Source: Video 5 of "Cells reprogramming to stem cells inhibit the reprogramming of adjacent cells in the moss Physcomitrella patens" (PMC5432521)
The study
The authors use the moss Physcomitrella patens. In cut leaves of this moss, differentiated leaf cells facing the cut are already known to be able to turn into chloronema apical stem cells, without added hormones. The authors isolate single cells or small groups of cells in excised gametophore leaf pieces by killing the surrounding cells with a UV laser, then film the survivors to ask whether neighbouring cells influence each other.

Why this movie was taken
It follows the nuclei of two adjacent living leaf cells, aligned parallel to the proximal-distal leaf axis, after isolation. The line carries HTB2-mRFP (histone H2B fused to red fluorescent protein), so nuclei are red; the fluorescence is overlaid on grey bright-field images. It is a single panel. The clock, in hours after isolation, is at upper left and runs from 0 to 72 h (175 frames; the methods give imaging intervals of 10 or 20 min). Scale bar 20 µm.

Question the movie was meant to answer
What happens to the nuclei and to the two cells over the three days after isolation, and is it the same in both cells?

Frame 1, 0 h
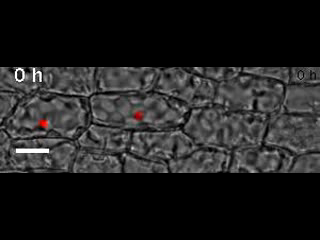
Two differentiated leaf cells have just become the only living cells in this patch of a one-cell-thick moss leaf blade. They lie end to end along the leaf axis, sharing a transverse wall. Each carries a single compact HTB2-mRFP nucleus about 5 µm across, while the surrounding cells show no histone signal, as expected after the laser killed them, though their walls still hold the survivors in place. Rounded bodies packed into the two living cells are probably chloroplasts.

In an intact leaf such cells are haploid, photosynthetic and no longer dividing. Cutting is known to release cells at the wound edge from this state: they re-enter the cell cycle and grow out at the tip as chloronema apical stem cells. Here each cell has lost all its living neighbours but one, to which plasmodesmata in the shared wall may still connect it. The experiment asks whether both reprogram, or whether one restrains the other.

At 0 h neither has visibly responded. The nuclei look like interphase nuclei, near the side wall in the shorter cell and near mid-length in the longer one, with no new wall or bulge. The two start out alike, and nothing yet predicts which will respond. This image does not show which is distal.

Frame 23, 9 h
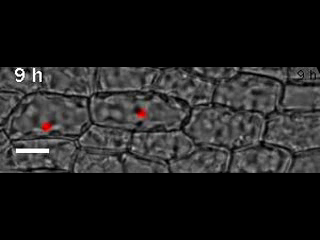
Both cells are alive but have not visibly re-entered division: nine hours after isolation each still holds one compact, round HTB2-mRFP nucleus, with no condensed chromosomes, no new wall and no bulge. The first change this marker may show is nuclear size. The shorter cell's nucleus rises from about 4.5 to 5.1 µm across, with a weaker trend in the longer cell (4.6 to 4.8 µm), so chromatin may be starting to loosen, although steps this small are near the resolution. In whole cut leaves of this moss, transcript levels have already changed widely by 6 h (PMC3344888), so early reprogramming is plausible. H2B marks chromatin in every cell-cycle phase, so it would not by itself reveal entry into S phase.

The nuclei do move, but only by a few micrometres and without a lasting direction. The longer cell's nucleus shifts about 5 µm away from the shared wall until about 7 h, then comes most of the way back, while the shorter cell's wanders near its side wall. This is probably cytoskeletal jostling rather than polar migration.

The rounded, probable chloroplasts become less distinct in mid-cell by 7–9 h, suggesting that they are rearranging, though a focus change could do the same. So far, neither cell has pulled ahead of the other.

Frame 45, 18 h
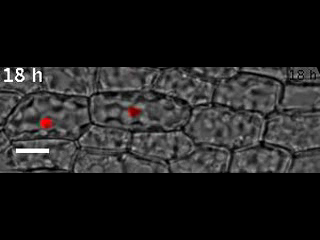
Both cells remain undivided at 18 h, but both nuclei are enlarging, the first shared sign that each cell is responding to isolation. Measured at half its peak signal, the shorter cell's HTB2-mRFP nucleus grows from about 4.5 µm across at 0 h to 5.8 µm, and the longer cell's from 4.6 to 5.6 µm. The rise is gradual over many frames and similar in both cells, which argues against blur or a passing focus change. Swelling with chromatin decondensation, or growth before DNA replication, are the likely causes. There is no mitotic figure, new wall or tip bulge.

The shorter cell's nucleus leaves its side wall by about 3 µm around 10 h and mostly stays there. The longer cell's nucleus ends about 4 µm closer to the shared wall, most of that shift coming between 11 and 13 h. Its weak signal at 18 h resembles a dip at 10 h that recovered, so it probably drifted out of focus rather than lost histone.

The probable chloroplasts become distinct again across both cells, while the dead neighbours' contents barely change. This favours real rearrangement in living cytoplasm over a general focus shift. Neither cell clearly leads yet.

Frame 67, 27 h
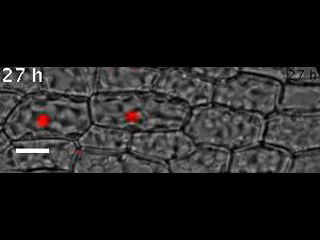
Both nuclei have now enlarged substantially, so both cells appear to have begun an early response although neither has divided. The shorter cell's HTB2-mRFP nucleus levels off near 6.7 µm across by about 24 h, roughly twice its area at 0 h, and the longer cell's reaches about 6.4 µm and is still growing. Total HTB2-mRFP per nucleus also roughly doubles in each cell. Decondensation alone would spread the histone without adding to it, so more of it is probably being made, as would fit DNA replication, though fluorescence shown at display contrast cannot prove S phase. In whole cut leaves of this moss, tip growth and cytokinesis begin about 24 h after cutting (PMC3344888), so these two could be preparing to divide. Neither shows condensed chromosomes, a new wall or a bulge.

The longer cell's nucleus regains a strong signal by 21 h and keeps it, supporting the earlier reading that it had drifted out of focus. Both nuclei move only 2–3 µm overall, so neither is migrating to a cell end.

The cytoplasm is more active, with probable chloroplasts reshuffling in both cells while the dead neighbours stay fixed. Faint streaks in the longer cell beyond its nucleus at 25–27 h may be cytoplasmic strands. Neither cell clearly leads.

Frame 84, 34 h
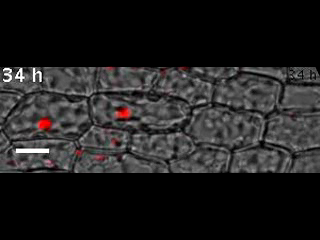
The two cells now begin to differ: in the longer cell the cytoplasm reorganises and the nucleus makes its fastest move so far, while the shorter cell stays quiet. The longer cell's nucleus drifts 2–3 µm away from the shared wall until about 33 h, then travels roughly 8 µm back toward it by 34 h. At 33–34 h this cell's mid-region beyond the nucleus also clears, with dark bodies, probably chloroplasts, lining its walls. Such coordinated movement suggests cytoskeletal remodelling, possibly before division, but one displacement does not establish polarity.

Its HTB2-mRFP nucleus looks broader and dimmer at 31 h, then compact and bright again at 33 h. This could be nuclear swelling or just a focus change. The shorter cell's nucleus only wanders by a few micrometres. Neither cell shows clear mitosis, a new wall or a bulge.

Weak, irregular signals strengthen in the dead neighbours, probably autofluorescence from degrading contents rather than surviving nuclei.

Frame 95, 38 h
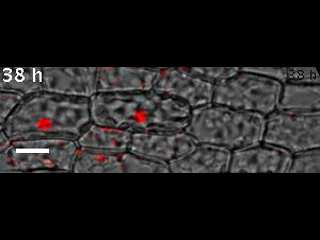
The longer cell's nucleus reverses its earlier run toward the shared wall and returns to about mid-length, so that run was not the start of lasting polar migration. It moves about 7 µm away from the wall by 35 h, pauses and slips slightly back at 36–37 h, then advances another 5–6 µm by 38 h. Strands near the nucleus keep rearranging, so the cytoskeleton is probably repositioning it. Plant cells often centre the nucleus before dividing, but continued wandering is equally possible.

The shorter cell's nucleus stays within 1–2 µm, but its cytoplasm is not quiet: dark bodies, probably chloroplasts, gather along its side walls and beside the shared wall. Reorganisation is therefore no longer confined to the longer cell.

Both nuclei hold the enlarged size they had reached by about a day, roughly 6.2–6.6 µm across against 4.5 µm at 0 h, without growing further. The two cells thus still match in this early sign of reprogramming, and the shorter one has not yet fallen behind. Neither shows condensed chromosomes, a new wall or a bulge.

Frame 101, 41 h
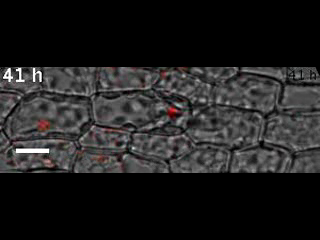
The longer cell polarises and is probably entering mitosis. Its nucleus stays near mid-length until about 40 h; within the next half hour its chromatin appears roughly 17 µm farther toward the end away from the shared wall, about 10 µm short of it. There the HTB2-mRFP is compact, about 4 µm across against 7–8 µm just before, and it stays as bright as before while every other signal, the shorter cell's nucleus included, falls by half or more. That is what condensed chromosomes would do, so this is probably a prometaphase or metaphase figure, and the return to mid-length at 38 h looks like a pause before this move.

The cytoplasm changes first: from 39 to 40 h strands form between the nucleus and that end. By 41 h they converge around the chromatin, leaving the rest of the cell clearer, probably because the vacuole fills it. Actin or microtubules in these strands probably pull the nucleus, though neither is labelled.

In cut moss leaves, reprogramming cells grow out at one end, so this may mark the future outgrowth site. The boundary there looks smudged, but a bulge is not clear.

The shorter cell's nucleus barely moves. Its dimming is shared by the dead neighbours' signal, so it is probably exposure or display contrast rather than histone loss.

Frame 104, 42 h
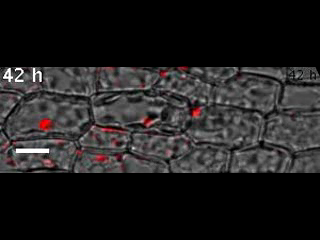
The longer cell divides, the first of the pair to do so. The compact chromatin seen near its far end at 41 h is replaced within half an hour by two masses about 17 µm apart, confirming that it was a mitotic figure; chromosome separation itself falls between frames. The axis lies roughly along the cell, so the nuclear run placed the division near the end away from the sister cell.

The daughters then part to about 30 µm. The outer one passes the original end outline and halts just beyond it, while the inner one moves back toward mid-length along a cytoplasmic strand. Since the outer nucleus now overlaps the dead neighbour, this end has probably bulged over or under it; the smudge at 41 h was likely that outgrowth. This fits formation of a chloronema apical stem cell, although a new wall is not clearly resolved between the daughters.

The shorter cell keeps one undivided, nearly stationary nucleus. Its signal recovers, so the dimming at 41 h was not histone loss. The nucleus now measures about 6.0 µm against 6.6 µm at 38 h, a possible first decline from its enlarged state, though a small refocus could account for it. The two cells' fates have now visibly diverged, but inhibition by the longer cell is not yet shown.

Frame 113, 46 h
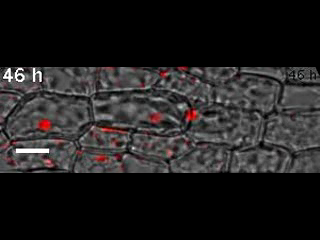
The longer cell's two daughter nuclei settle after mitosis, and its outgrowth probably extends. They first draw together, from about 30 µm apart to roughly 17 µm by 43–44 h, then part to about 22 µm. The outer nucleus therefore had not halted beyond the end: it returns to the boundary, then edges outward again.

The inner daughter's HTB2-mRFP signal almost vanishes at 43–44 h, then returns as a rounder, broader nucleus clear of the side wall. This fits drifting out of focus plus chromatin decondensing into interphase. Similar re-approach in other plant cells follows phragmoplast disassembly, but a new wall is still not clearly resolved here.

From about 45 h dark bodies, probably chloroplasts, appear just beyond the outer nucleus, over the dead neighbour. Its own contents had stayed largely fixed, so this strengthens the case for a living protrusion, probably the young chloronema apical cell.

The shorter cell keeps one stationary, undivided nucleus, consistent with restraint or merely delay.

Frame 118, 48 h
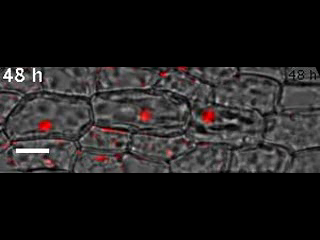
The longer cell's outgrowth is now elongating as a filament, and its nucleus is following it outward. The outer daughter nucleus clears the old end boundary completely, advancing about 10 µm, mostly after 47 h. Dark elongated bodies, probably chloroplasts, line up ahead of it and now reach most of the way along the dead neighbour, roughly 40 µm beyond the old end. This strongly supports a living protrusion growing over or under that neighbour, probably by tip growth. In chloronema apical cells the nucleus typically keeps pace with the tip through the cytoskeleton, which would explain its speeding up here.

The inner daughter retreats about 6 µm toward mid-length and its HTB2-mRFP signal sharpens, so the two nuclei end nearly 40 µm apart. Such independent movement suggests that a wall now separates them, although none is clearly resolved.

The shorter cell's nucleus stays single and almost stationary, with no bulge, so the pair's divergence widens.

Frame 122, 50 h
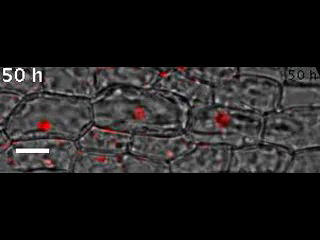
The longer cell's filament keeps elongating, and a second outgrowth begins on the flank of the old cell body. From about 48 h the side wall beside the inner daughter, between mid-length and the shared wall, bows steadily outward, by roughly 5 µm at 50 h, while the shorter cell's side wall does not move. The inner daughter still looks like an interphase nucleus, so this bulging comes before any sign of its dividing. Turgor on a locally loosened wall is the likely cause.

The outer daughter nucleus advances another 9 µm or so, fastest around 49 h. Dark bodies, probably chloroplasts, cross the far end wall of the dead neighbour and now lie over the next one, at least 60 µm from the old cell end. Since dead contents could not cross that wall, this is strong evidence for a living protrusion outside the old cell outlines.

The outer nucleus broadens and dims, with patchy HTB2-mRFP. The shorter cell's nucleus stays bright, so this is not an exposure change; the nucleus may be enlarging, or slightly out of focus. The inner daughter dims too and drifts about 4 µm toward the shared wall, putting the daughters about 50 µm apart. A wall between them remains unresolved. The shorter cell stays undivided.

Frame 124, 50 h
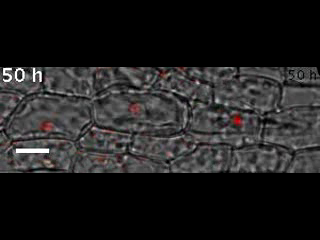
The leading cell of the new filament is probably entering mitosis again, about 8 h after the first division. Its HTB2-mRFP nucleus is broad and patchy, about 9–10 µm across, and barely moves at first. It is then replaced by one compact mass of roughly 5 µm, about 9 µm nearer the tip. HTB2-mRFP dims in every other nucleus and in the dead neighbours, probably from exposure or display contrast, yet this mass stays bright, as it did in the longer cell at 41 h and as expected if its chromatin has condensed. The earlier broadening therefore now looks more like swelling before division than post-mitotic decondensation.

The mass could be a metaphase plate, or one daughter set with its sister out of focus; no second set is clear, so division is not yet shown. Probable chloroplasts also rearrange around it, some now lying just behind, suggesting that the cytoplasm reorganises too.

The inner daughter moves about 3 µm toward the shared wall and as far toward the side wall that is bulging outward there. This suggests that its nucleus is being drawn to the new growth site. The shorter cell remains undivided.

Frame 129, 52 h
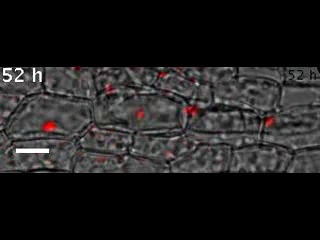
The longer cell's lineage completes two more divisions, so both products of its first mitosis are cycling. In the filament, the compact chromatin mass at 50 h splits along the growth axis into two masses about 17 µm apart. That mass is therefore best read as a metaphase plate. The daughters part to nearly 50 µm: one crosses the dead neighbour's far end wall, following the tip, while its sister backs up to the old cell end. A faint transverse line near where they separated may be a new cross wall.

About an hour later the inner nucleus divides too. It first moves up against the side wall that has been bowing outward since about 48 h, its HTB2-mRFP condenses to about 4 µm, and two masses separate obliquely to about 24 µm. One returns to mid-cell; the other enters or passes the bulged flank near the shorter cell. Here the wall bulges first, then the nucleus moves to it, then the cell divides, so the growth site is set before mitosis, and this daughter is probably founding a second outgrowth.

The shorter cell's nucleus remains single and stationary but is becoming narrower, about 5 µm wide against 6 µm at 38 h. Living next to a proliferating neighbour has not triggered its division.

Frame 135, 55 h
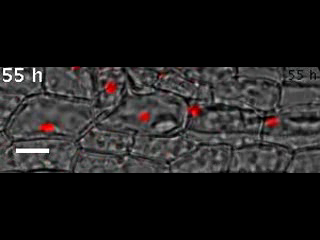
The longer cell's lineage now completes cytokinesis near the shorter cell, and the daughter there is probably forming a second outgrowth. By 53 h a thin oblique wall appears between the two newest nuclei, running from the side wall toward the base of the shared wall. It becomes bolder by 54 h, cutting off a wedge-shaped cell that now lies between the shorter cell and the rest of this lineage. Such walls are laid down by a phragmoplast, unlabelled here.

The wedge cell's nucleus jumps about 5 µm outward, returns, then edges out again. By 55 h it lies past the old side wall, where that outline is interrupted and flanked by new contours, so the flank that had bowed outward now seems to be growing on as this cell. Both newest nuclei become rounder and brighter in HTB2-mRFP, consistent with interphase nuclei re-forming, although focus may contribute. The two filament nuclei advance only about 2 µm.

The shorter cell's nucleus stays single and nearly still, but it changes shape. It is now an oval about 8 µm long and 4.4 µm wide, close along the side wall, whereas it was almost round at 24–27 h. It may be pressed flat by an expanding vacuole, as in a quiescent leaf cell, though this is a guess.

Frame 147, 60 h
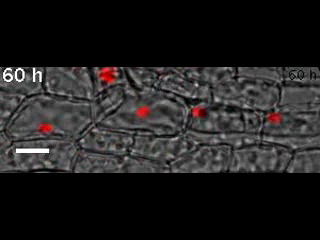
The daughter nearest the shorter cell is growing outward as a second protrusion. Its nucleus moves steadily away from the old cell body, about 7 µm in five hours, and the cell's base clears behind it, with the oblique wall and the old side-wall outline now sharper. This nucleus-forward, vacuole-behind layout matches the first filament and probably reflects tip growth, although the tip itself is not visible. Its HTB2-mRFP nucleus also widens from about 8 to 10 µm and turns patchy by 60 h. The filament's nucleus did this before mitosis, so another division may be near, though a focus change could contribute.

The first filament's two nuclei shift only 2–3 µm and do not divide. A transverse line between them becomes clearer, supporting a cross wall. The inner nucleus stays in mid-cell, with slight drift.

The shorter cell keeps one undivided, almost stationary nucleus, about 18 h after its neighbour's first mitosis, and that nucleus is shrinking in outline. It covers about 24 µm², down from a peak near 36 µm² at 24 h, and its HTB2-mRFP weakens while the neighbouring lineage's nuclei stay bright. The cell thus seems not merely late but to be losing the nuclear enlargement it had shared with its partner. The frames do not show the cause.

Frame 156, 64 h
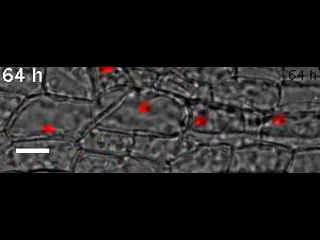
The second outgrowth keeps extending: its nucleus moves steadily outward by at least 4 µm and is leaving the field by 64 h, with no chromosome separation seen while it remains in view. The division that its broad, patchy nucleus seemed to herald at 60 h is therefore unconfirmed, and later mitoses there could be missed. Behind it, the wedge-shaped base clears, probably as its vacuole expands, and the oblique wall becomes traceable from near the shared wall to the opposite side wall, supporting complete separation from the inner cell.

The inner nucleus drifts nearly 3 µm toward the side from which this outgrowth arose, too little to show repolarisation. In the first filament, the outer nucleus advances about 3 µm, its sister slides roughly 5 µm across the cell, and dark bodies, probably chloroplasts, gather near the end wall behind the outer nucleus. Neither nucleus divides.

The shorter cell's single nucleus only jitters by about 2 µm. It is still alive, judging by its retained HTB2-mRFP nucleus, but not reprogramming visibly.

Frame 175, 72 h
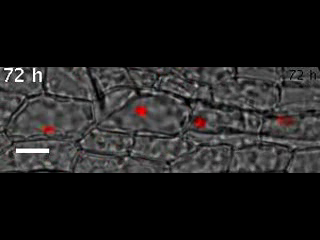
The longer cell's descendants remain alive at three days, with their outgrowths established, but no further mitosis is seen in view. The second outgrowth's nucleus leaves the field by 66 h and does not return, consistent with following its tip. From about 69 h a thick dark contour appears near its base, perhaps the growing cell deforming dead walls.

In the first filament, the outer nucleus advances about 4 µm or more, then elongates to roughly 10 µm and dims by 71–72 h while its sister and the inner nucleus stay bright. This could be pre-mitotic swelling, as before the 52 h division, or focus drift. The probable chloroplasts bunched behind it disperse after 68 h. Its sister and the inner nucleus only wander.

The shorter cell keeps one undivided nucleus and makes no visible bulge, 30 h after its neighbour first divided. That nucleus remains a flat oval about 7 by 4.4 µm, and its HTB2-mRFP has fallen to about half its level at 24 h, back near the 0 h value, while the inner nucleus next door holds steady, so bleaching alone does not explain it. Both cells enlarged their nuclei on the first day, but only one went on to reprogram visibly. That fits inhibition by the leader, but intrinsic or positional differences could also explain it; one pair cannot decide.

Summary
Differentiated moss leaf cells can return to a stem-cell state after losing their neighbours, re-entering the cell cycle and growing out as filaments. Here two adjacent isolated cells respond alike at first: by 24–30 h both HTB2-mRFP nuclei have roughly doubled in area, from about 4.5 to 6.5 µm across, and neither cell has divided. Near 41 h the longer cell polarises: cytoplasmic strands form, and its chromatin, probably already condensed, appears about 17 µm nearer the end away from its partner. It divides by 42 h, and the outer daughter grows out over or under dead neighbours, its nucleus following the probable tip. From 48 h the old cell body also bulges on its flank. Around 50–52 h the filament cell divides again, and about an hour later the inner daughter's nucleus moves to the bulge and divides. By 53–54 h an oblique wall cuts off a wedge-shaped cell there; its nucleus moves outward and leaves the field by 66 h. The shorter cell never divides or visibly bulges, and its nucleus narrows and loses signal after about 41 h.

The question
The two cells begin alike and then part. Both nuclei enlarge on the first day. The longer cell's lineage then undergoes three mitoses in view, producing four nuclei and outgrowths consistent with chloronema formation. The shorter cell's nucleus goes from about 36 µm² at 24 h to about 25 µm² at 60–72 h, flattens along the side wall, and loses about half its peak HTB2-mRFP. The movie answers this descriptive question clearly for this pair: 0 h shows two similar small nuclei, 27 h both enlarged, 52 h all four nuclei of one lineage, and 72 h the flattened nucleus of the other cell. It only partly answers whether neighbours influence each other. The outcome fits inhibition by the leader, but intrinsic difference or position could also explain it here. Published work on such pairs reports the same pattern, an early nuclear expansion in both cells that later diminishes in the cell that is not reprogrammed, whereas almost all singly isolated cells reprogram (PMC6511839). Cell identity was not labelled, and the image does not show which cell is distal.

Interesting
First, growth sites are chosen before division. The longer cell's chromatin reaches the future outgrowth end before separating, and its flank bulges about 3–4 h before the inner daughter divides there. The order is clear, the mechanism unknown; imaging labelled actin and microtubules, with acute depolymerisation of each, would test it.

Second, both daughters of the first mitosis divide again within about 10 h, although the first took some 42 h. Reprogrammed competence may be inherited, and the leading filament does not stop its sister from dividing. I am confident of the timing, less so of inheritance. Cell-cycle and stem-cell reporters would test it.

Third, the undivided cell seems to start and then go back. Its nucleus enlarges as much as its partner's, total HTB2-mRFP roughly doubles by 24 h, and both later fall. I am confident of the rise, which the two cells share, and fairly confident of the fall, because the neighbouring inner nucleus does not fade; part of the later narrowing may be the nucleus turning flat. EdU labelling or DNA-content measurement could show whether it entered S phase. In a companion movie of another pair, one cell is killed at 48 h and the survivor makes a new wall and outgrowth at its far end by about 90 h, so the waiting cell there could still reprogram.

